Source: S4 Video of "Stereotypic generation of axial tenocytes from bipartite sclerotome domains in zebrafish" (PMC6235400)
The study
The authors use marker staining, photoconversion, transgenic reporters and live imaging in zebrafish embryos to ask where the tenocytes of the trunk come from. The sclerotome is a compartment of the somite.

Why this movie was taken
To follow cells carrying two reporters over time. Embryos are nkx3.1:Gal4; UAS:NTR-mCherry; col1a2:GFP, with no drug treatment stated. mCherry (red) marks nkx3.1-expressing sclerotome cells and, because the protein persists, their descendants; the paper notes that a few elongated muscle fibres are also red. GFP (green) reports col1a2, a collagen gene expressed in fibroblasts, including differentiated tenocytes. Three stacked panels show the same field: red and green merged (top), red over bright field (middle), green alone (bottom). Arrows were added by the authors: white follows a cell starting in the dorsal sclerotome, cyan one starting near the notochord. Confocal imaging starts at 26 hours post fertilization and lasts 25 h (170 frames; no printed clock). Scale bar 50 µm.

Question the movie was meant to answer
What happens to the traced red cells over time, and does their green signal change, and if so when and where?

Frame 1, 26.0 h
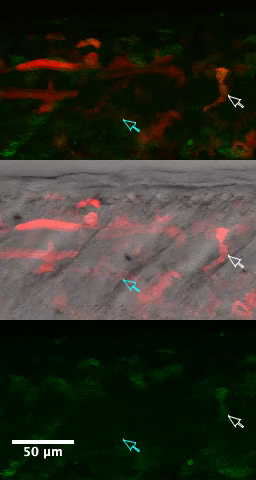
The trunk here is built of repeating muscle blocks, the myotomes, separated by oblique boundaries visible in bright field. Contracting fibres anchor at these boundaries, and tenocytes are the fibroblasts that settle there and produce collagen-rich matrix to transmit the force. The sclerotome, a small non-muscle part of each somite, is the candidate source. In zebrafish it has dorsal and ventral domains, and its cells are known to migrate, many of them toward the notochord [PMC12425304]. The persistent mCherry lets a cell be followed after it leaves its origin, while col1a2:GFP tests whether it turns on a fibroblast collagen programme.

At 26 h, the system looks early in that programme. The white arrow points to a slender mCherry-positive body that runs ventrally from a broad dorsal body and ends close to a myotome boundary, a migratory, mesenchymal form. The two meet at a narrow neck, so they could be one cell with a long process or two cells in contact. Both carry only faint GFP, so col1a2 is probably just starting. The cell near the notochord (cyan arrow) shows almost no mCherry or GFP, perhaps because it lies deep or expresses little reporter. GFP is weak and patchy elsewhere, and no boundary is yet clearly lined by GFP-rich cells. The long, straight mCherry-positive cells running head to tail are probably muscle fibres, not tenocyte precursors.

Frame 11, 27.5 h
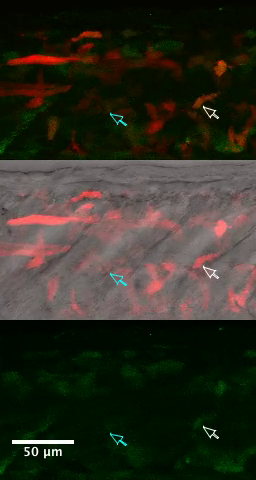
The white-marked cell is moving out of the dorsal sclerotome. It loses contact with the dorsal body by about 26.3 h, and its thin trailing process then shortens while the ventral end gathers into a compact, elongated cell beside an oblique myotome boundary, with the dorsal body left behind. That order, with a leading end first and the rest drawn after it, fits mesenchymal migration, probably guided by matrix along the boundary. The two bodies are either neighbours that had touched or sisters finishing a division, and no mitotic rounding settles which.

Both bodies keep only faint GFP, and the moving cell's is the weaker of the two, so moving has not yet brought a clear rise in col1a2 expression. The cyan-marked cell is still barely detectable. More ventral mCherry-positive cells become distinct and change shape, through migration into the focal plane or reporter build-up. The long fibres keep their form, as expected of differentiated muscle. Weak GFP follows one boundary ventrally, perhaps from fibroblasts already there.

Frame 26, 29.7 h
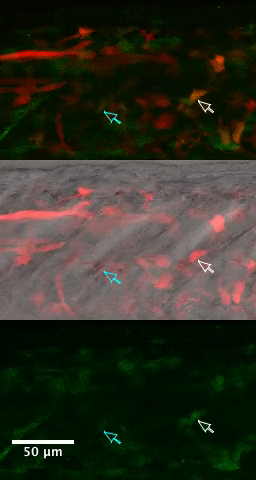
The white-marked cell has paused beside its myotome boundary and is starting to raise col1a2 expression. Its distance from the dorsal body barely changes, since both shift with the whole trunk, but it becomes shorter and slightly broader, and from about 28.4 h its GFP is clearly stronger relative to its mCherry than at 27.5 h. The dorsal body's GFP stays level, so the increase is probably specific to the boundary cell, perhaps prompted by matrix or tension there; GFP maturation delay means transcription could have begun before it arrived. From about 29.0 h a GFP-positive, mCherry-poor body also appears against its ventral end. The different reporter balance suggests a neighbouring fibroblast rather than part of the traced cell, though a process is possible. The cyan-marked cell shows only faint traces of both reporters.

The mCherry-positive cells outside muscle remain motile. One ventral cell draws its long process into a rounded body at 29.0 h, appears as two unequal, touching masses at 29.3 h, then is thin and forked again by 29.7 h. Mitotic rounding or retraction and re-extension would both fit; two separate daughters cannot be resolved. A dorsal cell also contracts from flat to compact, with a thin tail. The long fibres stay stable.

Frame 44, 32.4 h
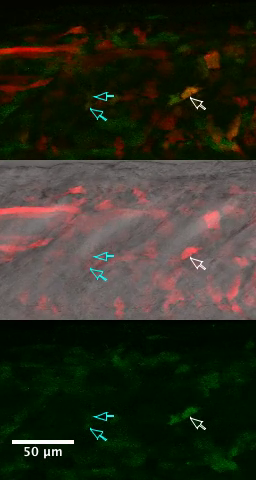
The white-marked cell is settling at its myotome boundary and continuing to raise col1a2 expression. It keeps its place beside the boundary while its GFP nearly doubles between 29.7 and 32.4 h. The GFP-positive, mCherry-poor body at its ventral end brightens too, so that the two together form an oblique GFP streak; the sharp change in reporter balance between them favours two cells. The dorsal body's GFP stays weaker and more diffuse, so the programme is stronger in the boundary cell, as expected if this is early tenocyte differentiation.

Near the notochord the cyan-marked cell probably divides. Faint but visible in both reporters, it gathers into a compact oval at 30.4–30.6 h, and at 30.7 h the oval is replaced by a longer, irregular trace where the authors begin to mark two cells. This fits mitotic rounding and re-spreading, although the daughters are not separate yet. Neither shows a sustained GFP rise.

Other mCherry-positive cells remain dynamic. Between the traced positions, one is round at 30.4–30.6 h and two-lobed at 30.7 h before fading into a flat form, probably a division. A larger one beside it stays a broad disc until about 31.3 h and then becomes irregular without visibly splitting. A long ventral process fades through retraction or loss of focus.

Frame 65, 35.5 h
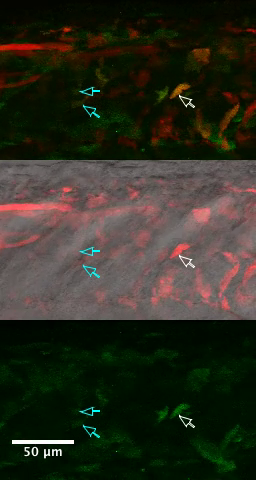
The white-marked cell is holding a tenocyte-like form, a tapered spindle about 17 µm long aligned with the oblique myotome boundary, while its col1a2:GFP goes on rising slowly. Its length hardly changes and it stays put apart from the drift of the whole trunk, so migration has given way to anchorage, probably through adhesion to boundary matrix. The GFP-rich, mCherry-poor body at its ventral end draws away, leaving a clear gap by about 34.4 h, which shows that it is a separate cell, probably another fibroblast. It carries weak mCherry, so it may also come from the sclerotome, but its origin is not shown.

The dorsal body keeps a broad form and weaker GFP. A dim, greener sheet becomes clearer along its ventral edge; its different reporter balance suggests another cell beneath. More ventrally, mCherry-positive cells stretch into long, curved ribbons, some carrying GFP, and a GFP streak there sharpens along the opposite slant. Other sclerotome-derived cells may thus be entering the same programme, with boundary alignment and collagen expression advancing together. The cyan-marked cells remain barely detectable, without a clear GFP rise.

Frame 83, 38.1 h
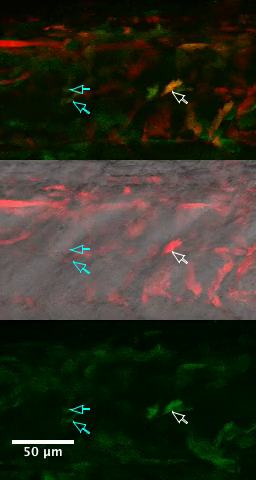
The white-marked cell is holding its place at the myotome boundary with col1a2:GFP still edging upward. Apart from trunk drift it barely moves and remains a short, tapered spindle, consistent with stable adhesion and continuing tenocyte differentiation. The neighbouring GFP-rich, mCherry-poor fibroblast stays separate. Near the notochord, the lower cyan-marked cell begins to brighten in GFP from about 36 h, still faintly, so col1a2 may be switching on there some hours after the white-marked cell; the upper one changes less.

The dorsal body now reshapes: its blocky form flattens from about 36.8 h into a thin head-to-tail streak along the dorsal edge of the muscle, with both reporters following the outline. The dim, greener sheet beneath it keeps its own reporter balance, so it is probably a second fibroblast over the muscle.

Collagen-expressing cells here still divide. Ventrally, a ribbon carrying both reporters becomes a smooth oval at 37.7 h, and at 37.8 h two separate bodies lie end to end in its place; both persist at 38.1 h, as expected of daughters. A small mCherry-positive cell beside it is round at 36.7–36.9 h and flat by 37.2 h with a fainter body next to it, probably another division.

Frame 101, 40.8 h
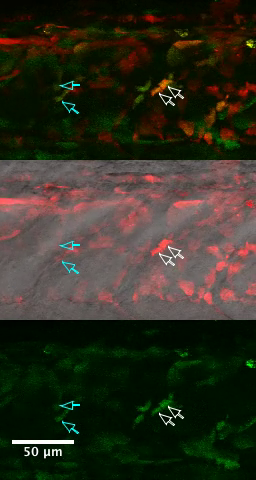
The white-marked cell appears to divide at the myotome boundary while still expressing col1a2. It is a tapered spindle at 38.6 h, rounds up smoothly at 39.0 h, is marked by the authors as two cells from 39.2 h, and by 39.5 h is a longer body along the boundary. This is the expected sequence of mitotic rounding, division and re-spreading, within about an hour. The presumed daughters remain touching and nearly in place, and by 40.8 h the pair is notched. Both keep mCherry and GFP, mostly inherited protein at first, so the collagen programme does not require leaving the cell cycle.

Divisions cluster around it. The neighbouring mCherry-poor fibroblast is round at 39.3–39.5 h and is two GFP-positive parts along the boundary by 39.6–39.8 h. More ventrally, one mCherry-positive cell rounds at 38.6 h and is two round bodies at 38.7 h, and a larger cell with both reporters is a smooth oval until 38.9 h, then a long, segmented form at 39.0 h. The dorsal body keeps its streak as the greener, GFP-positive sheet below it grows clearer. Near the notochord, the lower cyan-marked cell's GFP keeps strengthening and it now forms an oblique streak, probably the result of continuing col1a2 expression there.

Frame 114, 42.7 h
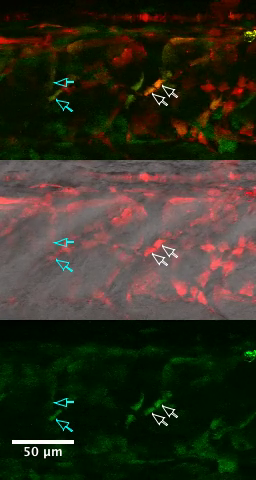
The two presumed daughters of the white-marked cell are separating in shape but staying at the myotome boundary. The notch between them deepens, clearest from about 41.7 h, and by 42.7 h they are two short, tapered bodies lying end to end along the oblique boundary, still touching. This supports the division inferred earlier. Both keep strong mCherry and col1a2:GFP, consistent with adhesion to boundary matrix and continued tenocyte differentiation, although inherited GFP could account for part of the signal.

The neighbouring mCherry-poor fibroblast's two parts also stretch out, the dorsal one into a thin crescent, as expected of daughters re-spreading after division. Near the notochord, the lower cyan-marked cell's oblique GFP streak is brighter and more distinct, strengthening the case that col1a2 is switching on there, later than in the white lineage. The upper one remains faint, a thin process running dorsally, with no matching rise.

Between the traced positions, an mCherry-positive cell is brightly round from 41.8 to 42.1 h and has lost that shape by 42.3 h, probably in mitosis, though its daughters cannot be resolved.

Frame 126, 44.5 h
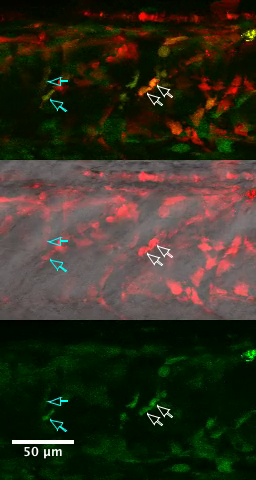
The fibroblasts over the dorsal muscle are probably dividing. The dorsal body's flat mCherry- and col1a2:GFP-positive streak thickens by 43.9 h, rounds into a smooth oval at 44.2 h, and is elongated again by 44.5 h. The greener sheet below it gathers in just afterwards, becoming a separate round body by 44.5 h, which confirms that streak and sheet are two cells. The speed fits mitotic rounding, in which a cell loosens its attachments and then re-spreads, but no daughters are resolved and simple retraction remains possible.

Another dorsal mCherry-positive cell rounds briefly at about 44.2 h, and a ventral, mCherry-poor fibroblast shortens from a spindle into an oval by 44.5 h, so collagen-expressing cells keep remodelling.

The white-marked pair stays end to end at its boundary with both reporters sustained. Near the notochord, the lower cyan-marked cell's GFP streak persists and looks slightly longer and clearer, supporting later col1a2 activation; the upper cell remains faint.

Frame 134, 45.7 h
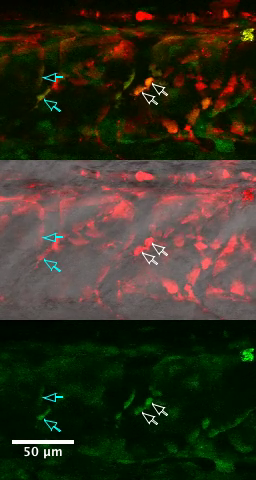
Two collagen-expressing fibroblasts finish what are very likely divisions and quickly flatten again. The round body below the dorsal streak is replaced at 44.6 h by two small bodies stacked along the edge of the muscle block. By 44.9 h they have spread into a thin mCherry- and col1a2:GFP-positive film curving around the dorsal corner of the block. Splitting within one frame interval of about 9 minutes supports mitosis over simple retraction. The GFP dims as the cells flatten, probably because the same protein is spread thinner rather than because col1a2 is switched off. The ventral, mCherry-poor oval also becomes two smaller bodies at 44.6 h, then fades into thin streaks by 44.9 h, so its earlier shortening was probably mitotic rounding.

The white-marked pair stays at its boundary with both reporters sustained, while the neighbouring fibroblast's dorsal part lengthens into a smoother crescent. Near the notochord, the lower cyan-marked cell keeps brightening in GFP and tapers along the boundary, with a fine process at its ventral end. The upper one remains a faint, thin process running dorsally, without a comparable rise.

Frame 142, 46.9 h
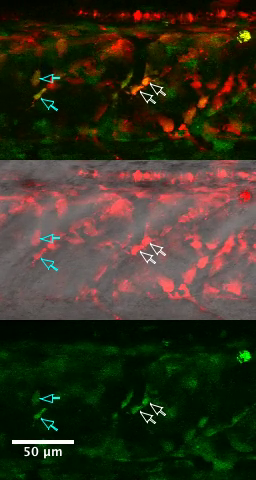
The upper cyan-marked cell, near the notochord, draws in its thin process and by 46.9 h is a short, broad oval in which both mCherry and col1a2:GFP are now distinct. This confirms that it carries the collagen reporter, although compaction concentrates existing protein, so the brightening need not mean a burst of transcription. Rounding before mitosis or simple retraction would both fit. A more dorsal cell with both reporters goes from a thin film to a compact body at about the same time. The lower cyan-marked cell keeps its tapered form and its GFP reaches its highest level so far, so col1a2 expression there looks sustained.

The white-marked pair stays attached end to end at its boundary with both reporters, the lower cell lengthening slightly. By 46.3–46.7 h a fine, beaded process extends dorsally along the boundary from the upper cell. Tenocytes in other zebrafish work grow long projections along the boundary between 36 and 48 h [PMC6345564], so this is probably further maturation.

Along the dorsal midline, a compact mCherry-positive cell becomes a row of segments from about 45.8 h, through spreading or division. Over the dorsal muscle another rounds at 46.7 h and is flat again by 46.9 h, consistent with mitosis, though daughters are not resolved.

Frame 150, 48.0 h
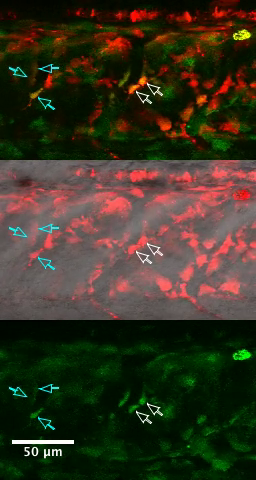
The upper cyan-marked cell, near the notochord, very probably divides. It is a compact oval until 47.2 h, and at 47.3 h, when the authors begin to mark two cells there, two small bodies are stacked along its dorsal-ventral axis; by 47.6 h they have thinned into faint traces of mCherry and col1a2:GFP. This favours mitotic rounding over simple retraction for the shape seen at 46.9 h. Part of the dimming fits inherited reporter being shared and spread through flattening cells, so it need not mean that col1a2 is switching off. The lower cyan-marked cell keeps its GFP and tapered form along the boundary, and the white-marked pair stays anchored with both reporters, as expected of settled tenocytes.

Other sclerotome-derived cells are still cycling. A dorsal cell with both reporters is round at 47.0–47.3 h, is two bodies at 47.4 h and has flattened by 47.6 h. A ventral mCherry-positive one between the traced positions is round at 47.6–47.9 h and by 48.0 h is a longer form with a waist, probably also dividing. Another at the dorsal muscle edge becomes compact from about 47.2 h and remains so.

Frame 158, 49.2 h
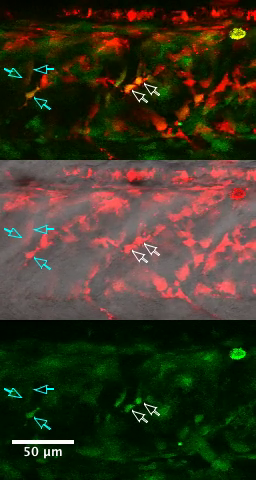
Sclerotome-derived cells over the dorsal muscle are probably still cycling, while the traced lineages hold their places. One mCherry-positive cell with weak col1a2:GFP is a smooth disc from 48.2 to 48.8 h, then loses that outline and flattens into an oblique band by 49.1 h. That pace fits mitotic rounding and re-spreading, though no daughters are resolved. The cell that became compact at the dorsal muscle edge has flattened by 48.2 h, so its compaction was also transient.

The white-marked pair stays at its boundary with both reporters sustained, and its fine processes, the dorsal one seen earlier and short ones at the other ends, persist and shift, as dynamic tenocyte projections do elsewhere [PMC6345564]. The lower cyan-marked cell keeps its GFP and tapered ends, its signal now level rather than rising. The upper pair is thin and its GFP is weaker than before the division.

Ventrally, a branched mCherry-positive cell thins or draws in its dorsal arm, leaving only the tip visible, beside a brightening GFP spot by 49.2 h. Retraction of a living process or shed debris would both fit; the spot is too small to be a new col1a2-expressing cell.

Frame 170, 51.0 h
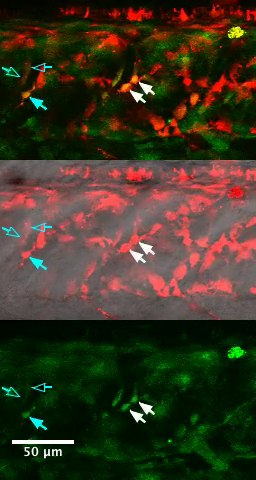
The traced lineages end as settled, collagen-expressing cells at the myotome boundaries. The white-marked pair barely moves and keeps mCherry and col1a2:GFP, and the lower cyan-marked cell keeps both, with tapered ends. The authors' arrows for these three become solid at 51.0 h, probably marking them as tenocytes. The upper cyan pair stays open-arrowed, thin and faint. It may be taking another fibroblast fate, or the GFP line may be reporting poorly there, since this reporter is known to be mosaic [PMC7644104]. GFP rose in the white lineage after it reached its boundary and later near the notochord, supporting a sclerotome origin with differentiation in place, although reporters and shape alone do not prove mature tendon function.

Proliferation probably continues beside them: the mCherry-positive cell just dorsal to the lower cyan-marked cell rounds into a smooth disc at 49.8 h and is elongating by 50.1 h, as in mitosis, though daughters are not resolved.

Ventrally, the separated mCherry tip enlarges from 50.1 h and is joined again to the branched cell around a dark gap by 51.0 h, so it was probably a living process that re-extended. The tiny GFP spot may still be debris.

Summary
Trunk muscle fibres anchor at oblique myotome boundaries, where tenocytes produce collagen-rich matrix to carry the force. In this movie, mCherry-positive sclerotome cells change from motile mesenchymal cells into fibroblasts held at those boundaries.

At 26.0 h the white-marked cell has a slender, migratory form and only faint col1a2:GFP. It parts from a dorsal body by 26.3 h and lies at its boundary by 27.5 h. Its GFP is clearly stronger from about 28.4 h and nearly triples between 27.5 and 32.4 h, while it stays a spindle aligned with the boundary. It rounds at 39.0 h and probably divides, leaving two attached cells that stay there, both reporters sustained, to 51.0 h.

The cells near the notochord follow later. The cyan-marked cell rounds at 30.4–30.6 h and is marked as two from 30.7 h. GFP in the lower one rises from about 36 h and levels off near 47 h. The upper one stays weak, rounds by 46.9 h and splits into two bodies at 47.3 h, leaving faint, thin cells. Meanwhile many other mCherry-positive cells migrate, round briefly and divide or re-spread.

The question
The traced cells move to or settle at myotome boundaries, divide, and carry col1a2:GFP. In the white lineage GFP rises at the boundary after the cell arrives (compare 27.5 with 32.4 h) and persists in both presumed daughters (42.7–51.0 h). Near the notochord the rise comes about 7–8 h later and only in the lower cell (compare 35.5 with 42.7 and 46.9 h); the upper pair dims after its division.

The movie answers clearly for the white lineage from 27.5 h and partly for the cyan one, whose early cells are faint. It supports a sclerotome origin for tenocytes, with not every daughter becoming one: the authors' final solid arrows mark only three of the five traced cells. Reporters and shape cannot prove mature tendon function.

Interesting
1. Collagen-expressing cells appear to divide in place: the white-marked cell rounds at 39.0 h and becomes two cells at its boundary, and two bodies replace one at 37.8 h (a ventral ribbon) and 44.6 h (over the dorsal muscle). Tenocyte number could thus grow locally. This agrees with one or two divisions per sclerotome progenitor in a day reported for perivascular fibroblast lineages [PMC7644104]. Fairly sure for these cells. Test with a nuclear histone reporter, phospho-histone H3 or EdU.

2. A GFP-rich, mCherry-poor fibroblast lies beside the white lineage from about 29.0 h and probably divides at 39.5 h. It carries weak mCherry, so it may be a sclerotome descendant with low or mosaic Gal4/UAS expression, but another origin is possible. Its presence is clear, its origin unknown. Test by photoconverting sclerotome cells or by Cre lineage tracing.

3. From about 38 h, and more strongly later, mCherry-positive cells line the dorsal edge of the trunk with little GFP, while others over the dorsal muscle flatten into GFP-positive films. The sclerotome is known to form fin mesenchymal cells as well as tenocytes [PMC12425304], so these may be different fibroblast types, though mosaic col1a2:GFP [PMC7644104] could also lower the signal. This is tentative. Test by clonal tracing with scleraxis and fin-mesenchyme markers.

